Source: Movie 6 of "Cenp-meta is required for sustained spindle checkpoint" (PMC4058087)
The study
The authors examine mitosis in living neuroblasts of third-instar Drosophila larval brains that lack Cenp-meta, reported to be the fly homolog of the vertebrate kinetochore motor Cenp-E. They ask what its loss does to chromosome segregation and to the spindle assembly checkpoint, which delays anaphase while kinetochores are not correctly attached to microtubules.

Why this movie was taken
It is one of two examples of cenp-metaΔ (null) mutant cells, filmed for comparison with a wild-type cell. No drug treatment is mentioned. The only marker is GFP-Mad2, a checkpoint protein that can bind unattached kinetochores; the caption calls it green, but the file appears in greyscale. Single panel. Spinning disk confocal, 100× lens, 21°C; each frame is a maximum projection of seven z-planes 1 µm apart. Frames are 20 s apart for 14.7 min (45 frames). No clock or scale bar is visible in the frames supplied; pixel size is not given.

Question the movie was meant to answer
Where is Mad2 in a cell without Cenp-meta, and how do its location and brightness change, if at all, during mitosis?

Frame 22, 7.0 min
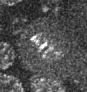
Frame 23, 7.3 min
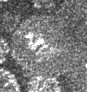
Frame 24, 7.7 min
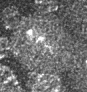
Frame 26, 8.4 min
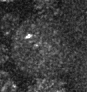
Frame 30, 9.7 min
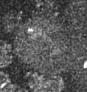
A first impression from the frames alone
The last Mad2-positive kinetochores end up far off centre, possibly as chromosomes near a pole. Seen: the focus at one end of the row at 7.0 min can be followed as the dominant signal through 8.4-11.0 min. It shifts toward the near margin of the neuroblast, apparently more than the neighbouring nuclei shift. By 11.7 min, when the outline is clear, it lies well away from the cell centre. Established: loss of Cenp-E-type motors in other cells leaves some chromosomes near poles with checkpoint protein. Inference: these may be chromosomes that left the plate or never held position on it, not simply slow attachers at one end of an aligned row. Drift of the whole neuroblast, or a plate tilting in depth, could also contribute.

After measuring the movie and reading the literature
Last Mad2 spot is off-centre, already published
In one fly neural stem cell lacking Cenp-meta, the last Mad2 spot sits well off centre, but most of its apparent outward travel is the cell drifting, and the paper already shows this spot and calls it a chromosome at a spindle pole.

When a fly neuroblast lacks Cenp-meta, some chromosomes fail to line up, and their unattached kinetochores would be expected to hold Mad2. The first reader saw the last Mad2 focus of this cell far from its centre and asked whether it had left the plate or lay near a pole. The decisive test, labelled poles and chromosomes, cannot be made here.

The focus is real. With frames centred on the cell outline it stands at z 9-15 from 7.7 to 12.7 min, against 3.6-7.0 for the strongest other peak. In a simpler test it reaches about 9-11, while the one wild-type Mad2 cell falls to 2.5-3.6 late on. In prometaphase, however, that wild-type cell also has a focus at the end of its array, so position alone is not the mutant feature; persistence is.

The movement is largely drift. Between 6.3 and 11.7 min the focus shifts 10.7 px and the fitted cell centre 6.4 px. Distance from the centre rises from 12-15 px to 18.6 and returns to about 15.5, a change of the order of the fitting uncertainty. At 5.3-7.0 min the focus was already the row's end. Neighbouring nuclei gave no usable reference.

Pole or plate rim cannot be decided. In 6 of 6 frames at 5.3-7.0 min, streaks run 55-84 degrees from the row, as if the row were a plate. Against this, the angle is only 19-42 degrees earlier, streaks are not above noise later, and the other two Mad2 movies give almost no usable streak direction. In the wild-type cell the Mad2 array is roughly parallel to the later division axis, so a row can follow the spindle.

A focus outlasting the other kinetochores appears in 3 of 3 other mutant movies opened, one cell each. In Movie 8 it lies near the division axis outside the lower kinetochore mass, in Movie 5 near a future daughter nucleus, and in Movie 9 beside the column, where it is lost in early anaphase.

The paper already reports the finding. Fig. 3C comes from this movie, arrows this focus, and calls it unaligned chromosomes at the poles lasting to late anaphase. Fig. 4 concerns cyclin B. Human cells lacking CENP-E show similar stalled polar chromosomes. What remains is a doubt, about 0.3, over the polar label for this one cell. I score it low.

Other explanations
1) Chromosome at a spindle pole (the paper's reading), about 0.5. For: in Movie 8 (1 of 3 other mutant cells) the BubR1 focus at (66,57) lies near the division axis outside the lower Rod mass (62.6,44.5) at f13. In Movie 5 the Mad2 focus is at (40,27) at f20, near the later upper nucleus at (35,29.5), 11 frames apart and not drift-corrected. In WT Movie 4 the Mad2 array (about 30-40 deg in most frames from f15) is roughly parallel to the later daughter-daughter line (about 23 deg, read by eye), so a Mad2 row need not be a plate. Against in this cell: streaks run across the row.
2) Chromosome at the rim of the plate, about 0.35. For: at f17-22 the streaks run 19-44 deg, above the noise 95th percentile in 6 of 6 frames, and differ from the row (138-155 deg) by 55-84 deg. In Movie 9 the BubR1 focus is about 6-8 px to the side of the Rod column (f5-7). Against: at f10-15 the difference is only 19-42 deg; at f23-28 streak coherence is below noise in 6 of 6 frames; streak direction could not be checked against a known division axis, since in Movies 4 and 5 it exceeds noise in 0 of 13 and 1 of 11 frames, and in that one frame it is parallel to the row (7 deg). No daughter nuclei appear in this cell.
3) Active movement outward from the plate, about 0.1. For: distance rises from 11.6-15 to 18.6 px. Against: it falls back to about 15.5 px and is of the order of fit uncertainty.
4) Plate tilt in depth: not testable in maximum projections.
5) Noise or a non-kinetochore particle: below 0.05 for noise; a particle is unlikely given continuity with the row.

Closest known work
PMC4058087 (source; opened): same cell, same focus, same polar reading; no position measurement. Nearest other paper opened: PMC4282051 (passages): HeLa cells lacking CENP-E or CENP-Q form a plate with some chromosomes trapped around the poles, and over 90% of non-bioriented unaligned pairs stay stalled. Same kind of phenotype; differs in species and in having pole and microtubule labels. PMC4660220 (opened at passages): Mad2 in fly aurA neuroblasts; the passages returned do not describe this. PMC7475649 (abstract only): review on CENP-E moving polar chromosomes to the equator. Putkey et al. 2002 and Yucel et al. 2000 known only as cited by the source. Left as new: only the doubt about 'at the poles' for this one cell.

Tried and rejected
Registration on neighbouring nuclei: correlations fell and shifts ran to or near the search limit. Free ellipse fits before about f26: unstable, replaced by fixed-radius circles that ignore the faint right edge. Cell shape as a clue to the division axis: inconclusive, grey material at lower right is present early and late. Automated array angle for Movie 5 in a check: box included neighbours. Streak direction in Movies 4 and 5: almost never above noise. Late Movie 5 peaks in a check lie at the mask edge, so their z values there are lower limits; the tracked version is a check. Brightness trends: unusable because of per-frame contrast scaling.

